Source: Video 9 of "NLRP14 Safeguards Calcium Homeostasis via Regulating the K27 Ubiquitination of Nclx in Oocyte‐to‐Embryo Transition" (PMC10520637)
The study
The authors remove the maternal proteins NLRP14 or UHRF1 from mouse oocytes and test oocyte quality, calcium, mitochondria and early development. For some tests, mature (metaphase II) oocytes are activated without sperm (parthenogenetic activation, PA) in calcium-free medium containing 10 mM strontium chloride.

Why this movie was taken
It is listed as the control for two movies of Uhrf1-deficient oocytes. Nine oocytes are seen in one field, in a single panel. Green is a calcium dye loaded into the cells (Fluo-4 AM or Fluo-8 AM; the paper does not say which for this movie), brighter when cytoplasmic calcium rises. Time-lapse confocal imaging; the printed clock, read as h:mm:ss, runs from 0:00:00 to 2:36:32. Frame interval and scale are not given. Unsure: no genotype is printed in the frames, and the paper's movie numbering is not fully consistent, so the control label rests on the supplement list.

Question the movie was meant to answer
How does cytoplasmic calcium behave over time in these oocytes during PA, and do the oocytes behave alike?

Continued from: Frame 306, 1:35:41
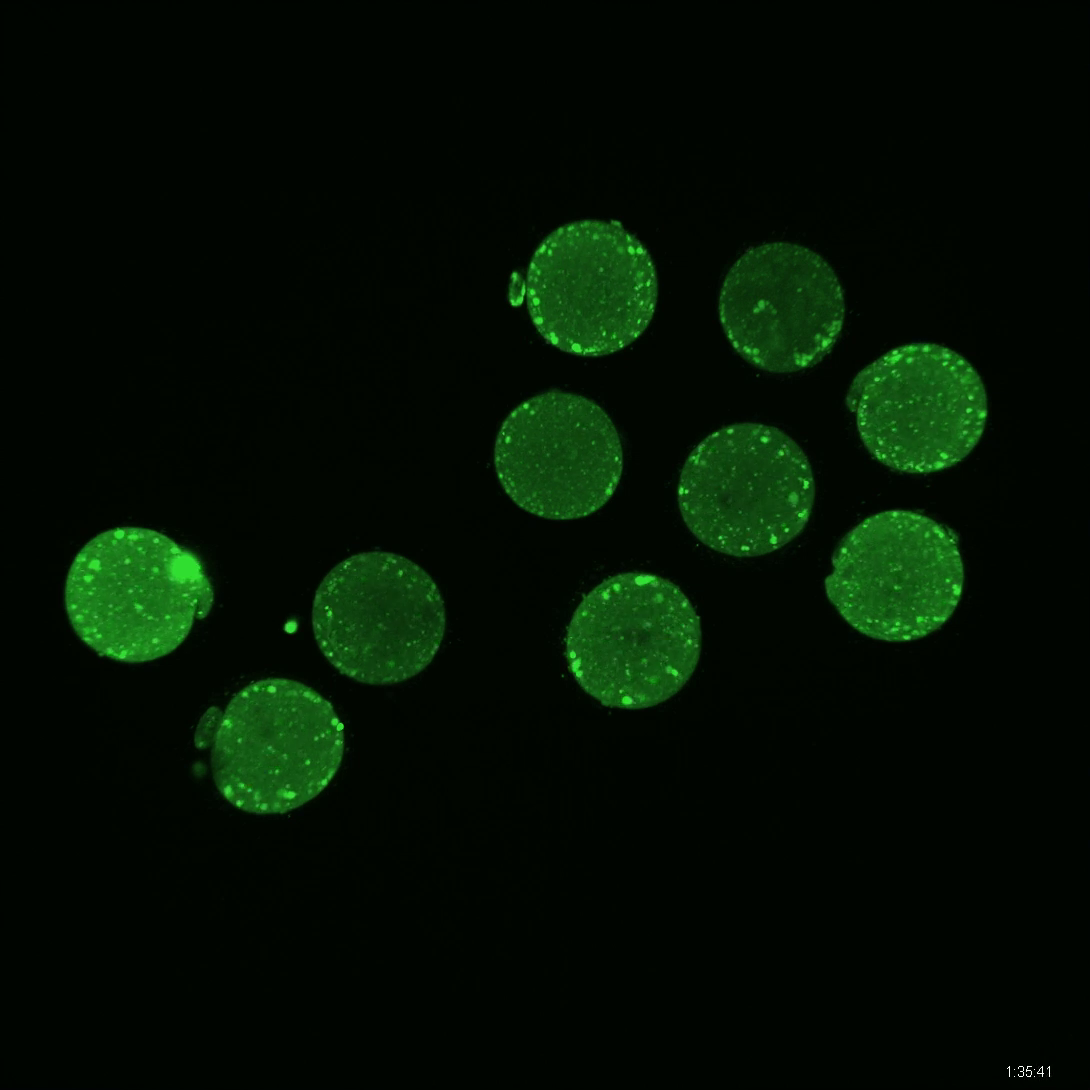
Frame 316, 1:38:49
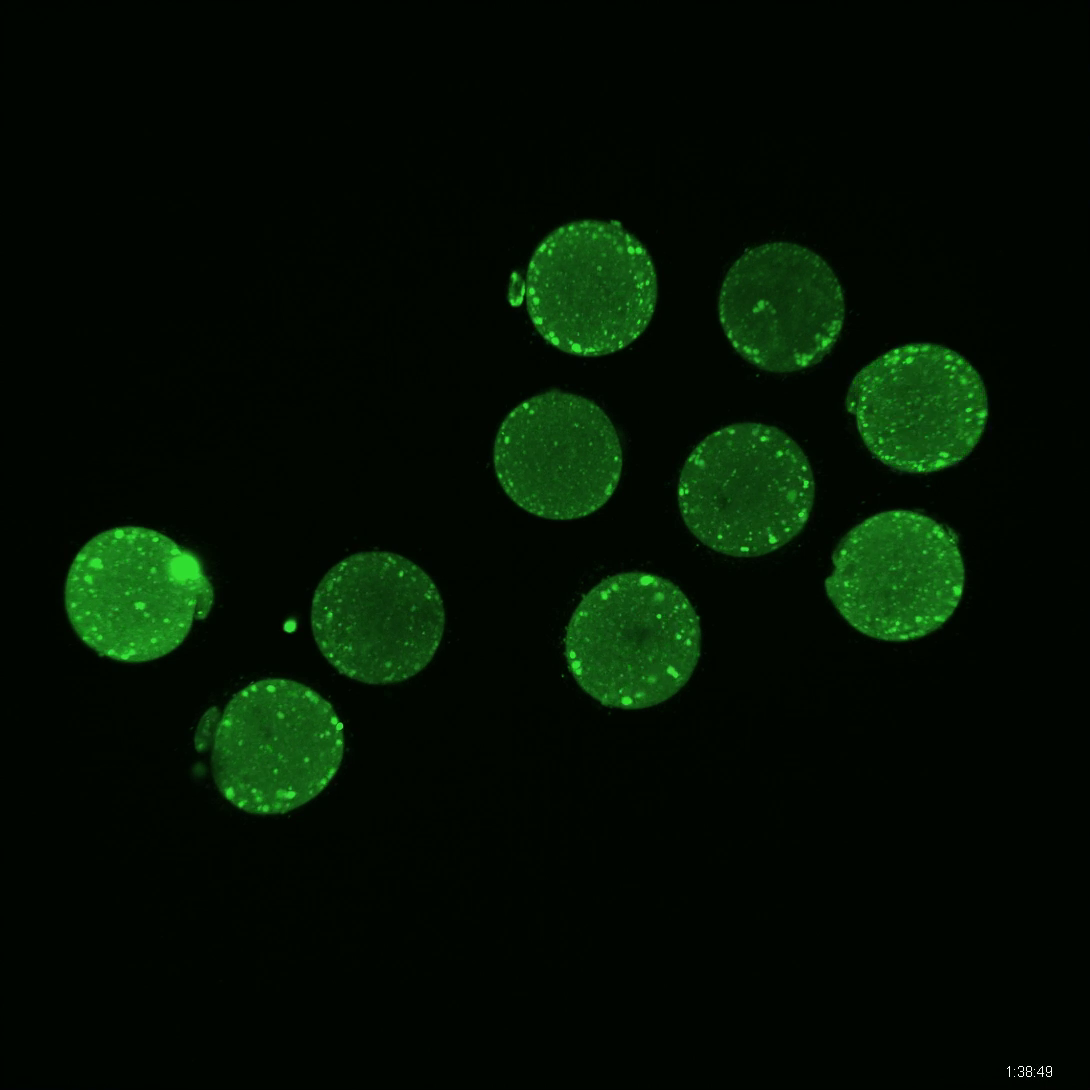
The upper outer-edge oocyte breaks the lull with another full transient, showing that its ER stores and IP3R1 channels still work while its probable second polar body is forming. Its cytoplasm goes from rest to near-saturated between 1:35:58 and 1:36:17, holds there to 1:37:15, fades through 1:37:52 and 1:38:11, and is back near rest by 1:38:49. Release therefore lasts about two and a half minutes, with a steep rise and a decline as clearance overtakes it.

This onset comes 18 minutes after its last one, following pauses of about 9, 11 and 15 minutes, so its pace is slowing step by step while each release keeps nearly the same length. Store refilling or receptor recovery is therefore probably what slows. The bulge brightens less than the oocyte and dims with it, perhaps through a remaining cytoplasmic connection, though glare could contribute.

The other outer-edge oocyte, also bearing a bulge, does not follow, so timing remains cell-autonomous. The leftmost keeps its higher resting signal, and the patchy oocyte remains silent.

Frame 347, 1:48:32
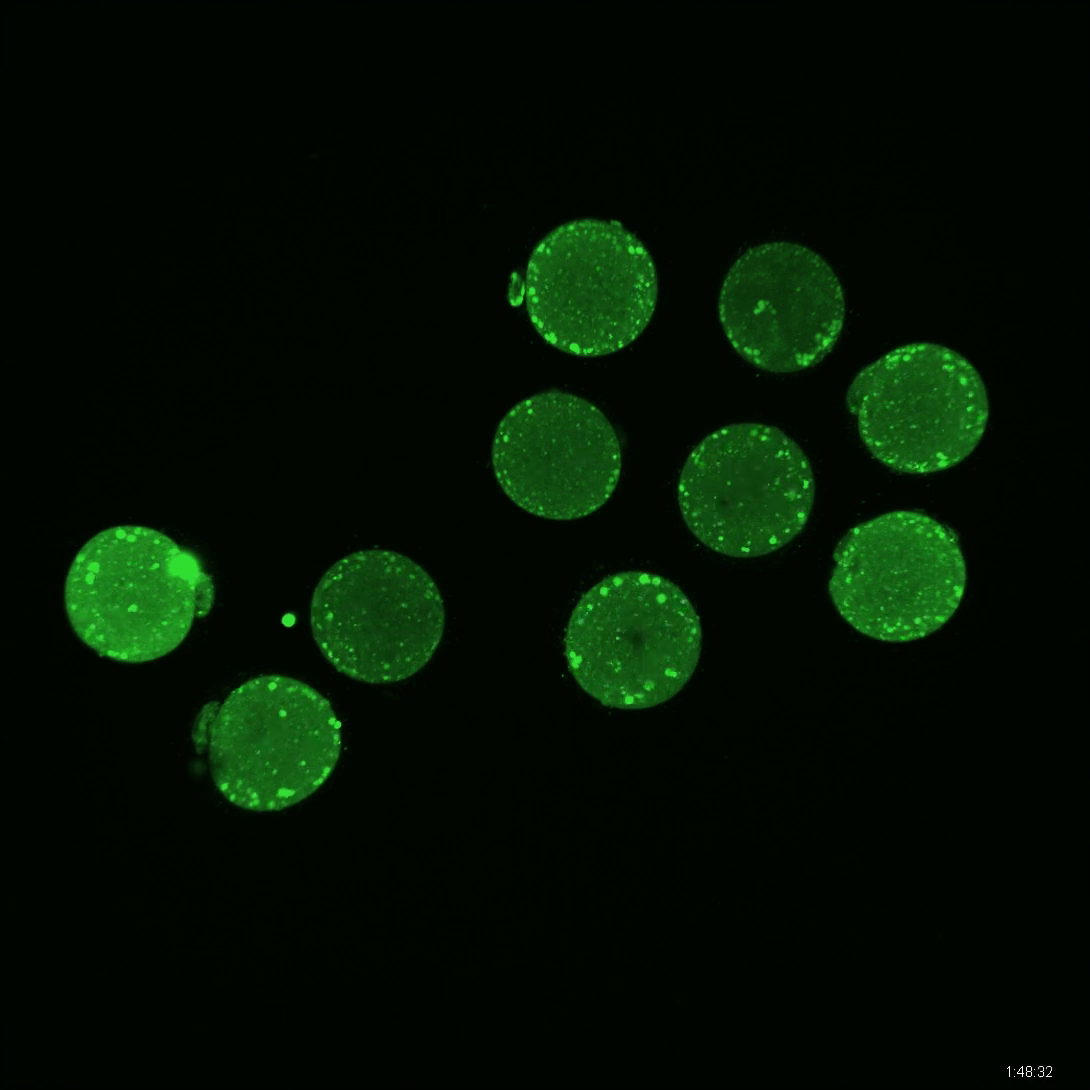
Calcium release falls silent across the whole group: no oocyte shows a transient at any moment over these nearly ten minutes. The upper outer-edge cell is still within its usual pause, but its neighbour and the lowest oocyte have gone at least 28 minutes without an onset, beyond their earlier pauses of up to 23. Ebbing store load, strontium entry or IP3R1 sensitivity could each hold them below threshold. The quiet cells stay dim, so failed clearance is unlikely. The leftmost rests highest, by much the same factor as at the start, and creeps up only slowly.

The lowest oocyte's lobe flattens against its surface and looks more granular, as a separating second polar body might, though a small rotation could contribute. The lower outer-edge cell's cleft becomes shallower instead, so its earlier deepening does not establish completed extrusion there; the bulge may have turned or relaxed. The patchy oocyte remains silent.

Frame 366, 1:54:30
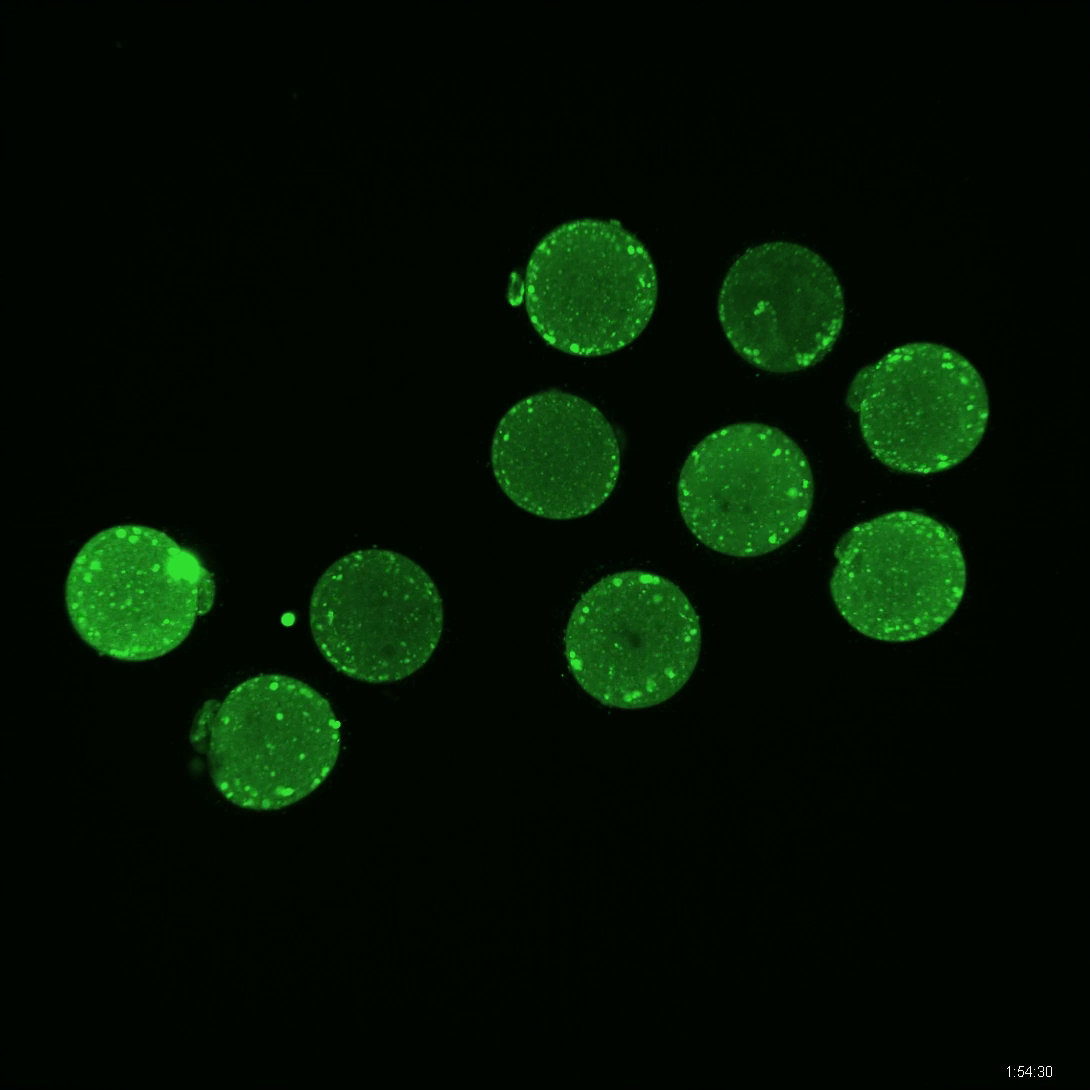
The leftmost oocyte breaks the group's silence with a full calcium transient, so its stores stayed releasable 52 minutes after its last onset. Its cytoplasm saturates within 19 seconds at 1:48:51, stays saturated past 1:51:00, and falls back to its resting level by 1:51:22. This steep rise and return in two and a half minutes fits regenerative IP3R1 release followed by clearance. Its steady signal beforehand gave little warning, as a flat dye signal cannot reveal gradual store refilling or IP3R1 recovery. Its lobe brightens and dims with it, consistent with a remaining bridge or the lobe's own stores.

The central oocyte brightens modestly throughout its cytoplasm by 1:54:30, possibly starting its first transient in 54 minutes; a further rise is needed to confirm it. The upper outer-edge oocyte's bulge now stands out behind a clearer cleft, supporting second polar body formation, though rotation could contribute. A faint, out-of-focus lobe also appears at the shoulder of the oocyte below the uppermost, possibly another second polar body. The patchy oocyte remains silent.

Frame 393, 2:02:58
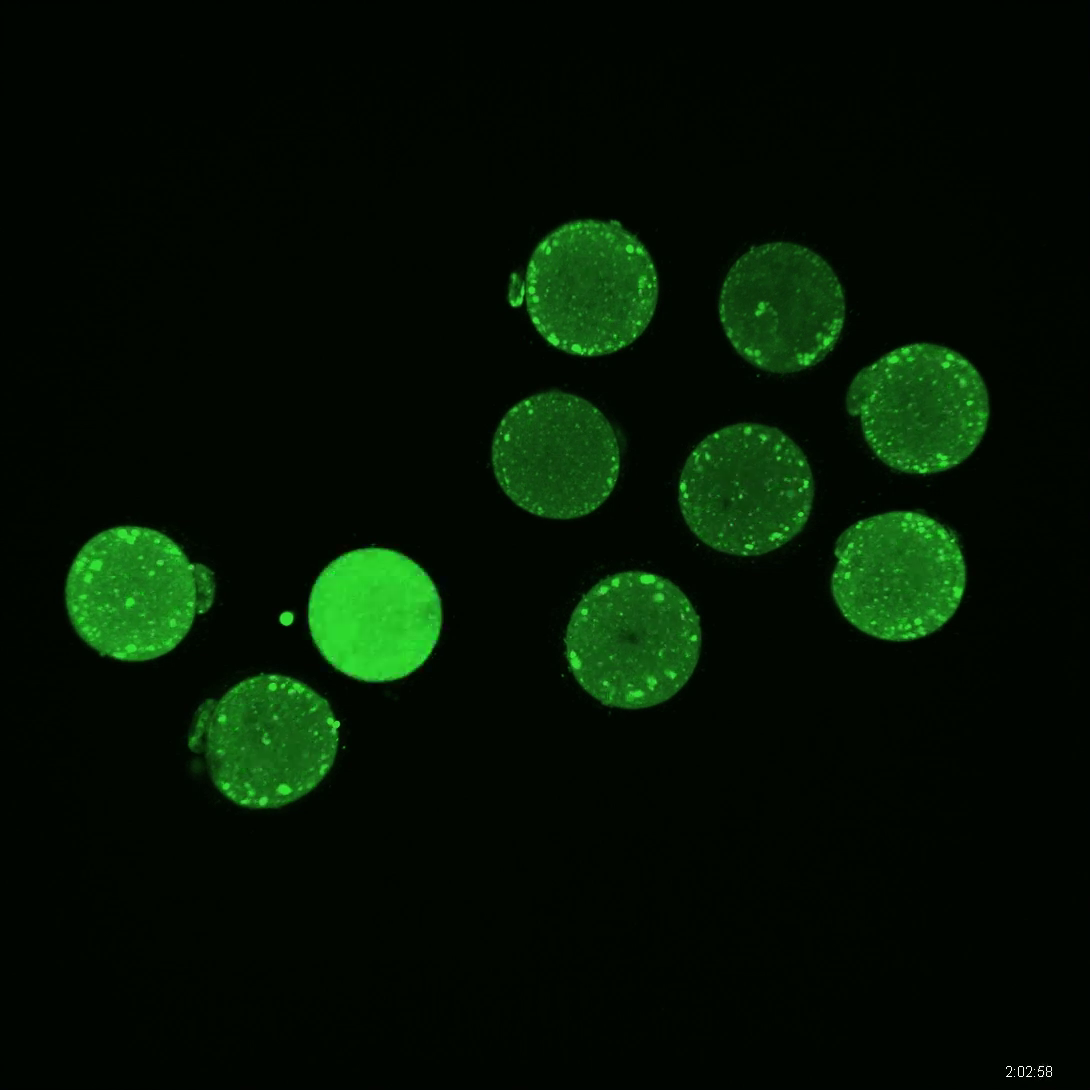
Calcium release resumes across much of the group, so the long quiet did not mean spent stores. The central oocyte's modest rise was the start of a real transient: it is bright from 1:54:49 and back at rest by 1:57:19. Both outer-edge oocytes then saturate at 1:57:00 and are largely clear by 2:00:09, the lowest follows at 1:58:16 and clears by 2:00:46, and the one beside the leftmost fires at 2:02:58. That last cell's pause was about 52 minutes, against 38 for the lowest and lower outer-edge cells and 21 for the upper outer-edge one. Slow store refilling or IP3R1 recovery probably sets such different pauses.

All three of these cells' lobes brighten strongly with their oocytes. The lower outer-edge bulge saturates with its cell, as if still continuous cytoplasm, and the lowest cell's lobe comes close, rising about fourfold from a dimmer rest. Open bridges, or stores within the lobes, could each explain this; glare may add some signal.

The leftmost cell's bright body loses its signal in one step at 1:57:19 while the lobe remains. Having gained signal for over an hour, it was probably an older polar body that lysed and lost its dye, or one that moved out of focus. The patchy oocyte remains silent.

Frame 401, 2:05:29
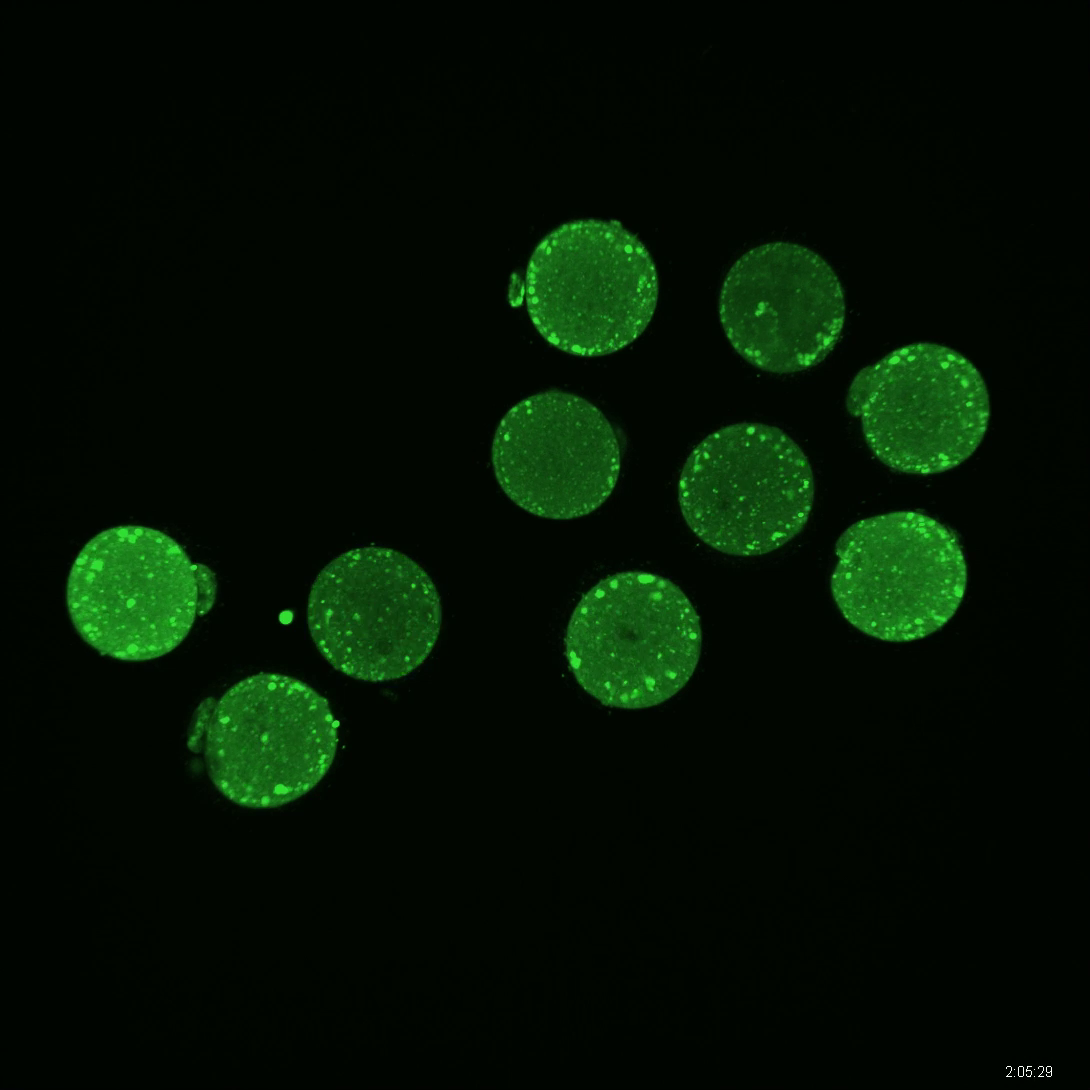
The oocyte beside the leftmost closes its calcium transient, showing that release and clearance still work normally after its long pause. Its cytoplasm peaks at 2:02:58, slips down gradually from about 2:03:55, is still clearly raised at 2:05:10, then falls close to rest by 2:05:29. A slow shoulder ending in collapse within 19 seconds again suggests that IP3R1 release partly balances the pumps until the channels close together. SERCA probably returns much of that calcium to the ER, with some exported.

The transient lasts two and a half minutes, the same as this cell's previous one, which followed a 25-minute pause. The 52-minute rest therefore did not prolong release, so the length of a transient and the pause before it are probably set by different steps.

As it dims, this cell shows a small round dark area that excludes dye, perhaps a vacuole or the spindle region; no polar body is evident. No other oocyte fires, the leftmost keeps its higher resting signal and the patchy one is silent.

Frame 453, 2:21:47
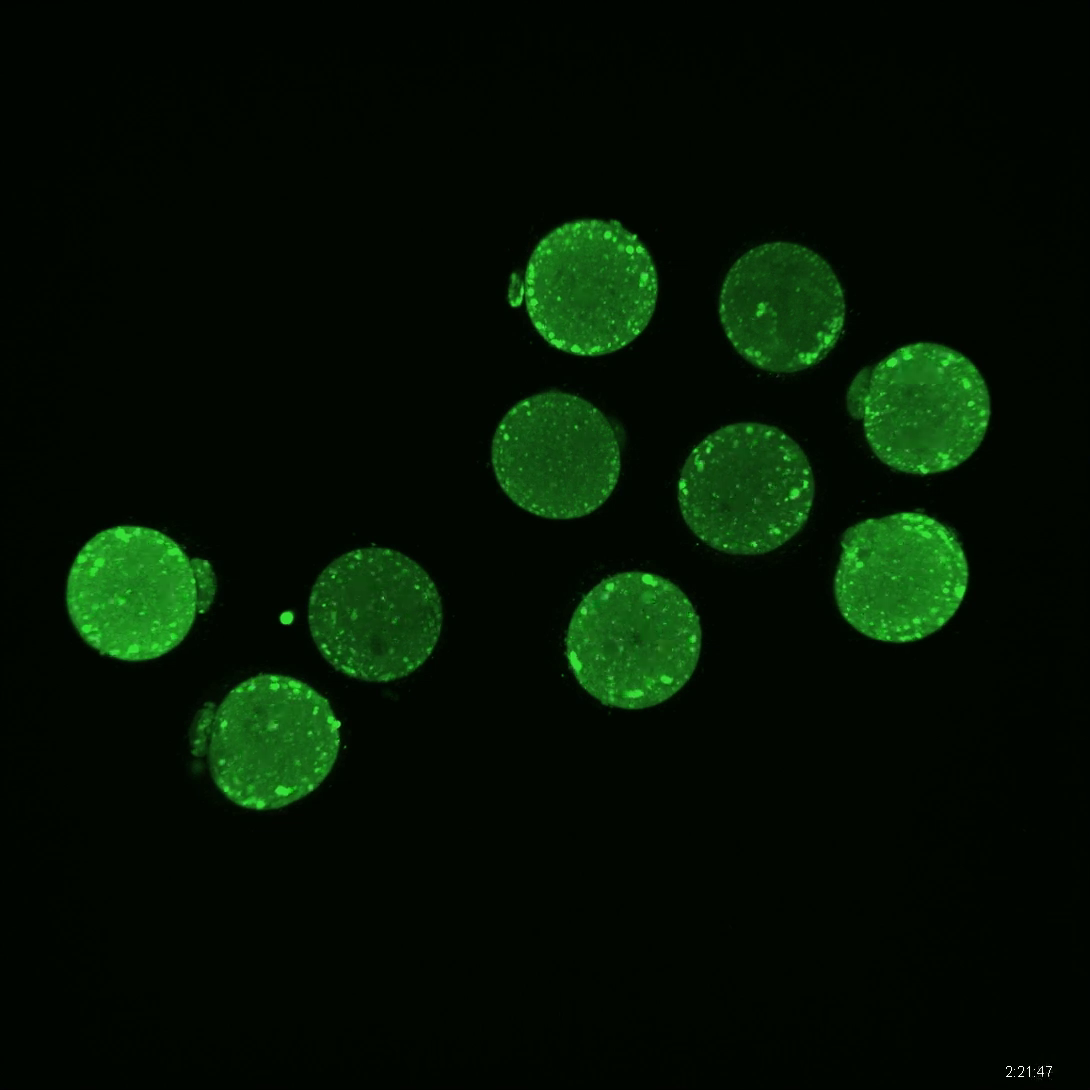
Calcium release is quiet again: no oocyte shows a transient across these sixteen minutes. The outer-edge pair have gone about 25 minutes without an onset, the uppermost oocyte 67 and the one below it 93, so store refilling or IP3R1 sensitivity is probably limiting. The earlier revival after such a lull means this cannot yet be called the end of oscillation.

The leftmost still rests brightest, much as it began. The lower outer-edge cell's resting signal, in contrast, has climbed relative to the group since the start, perhaps from retained strontium or slower clearance. That cell's bulge becomes more granular behind a clearer notch, which again favours second polar body formation, though turning could contribute. In the upper outer-edge cell, granules line up as short streaks facing its lobe, possibly along remnant spindle microtubules or cortical actin. The faint lobe on the oocyte below the uppermost persists. No pronucleus is clearly visible, and the patchy oocyte remains silent.

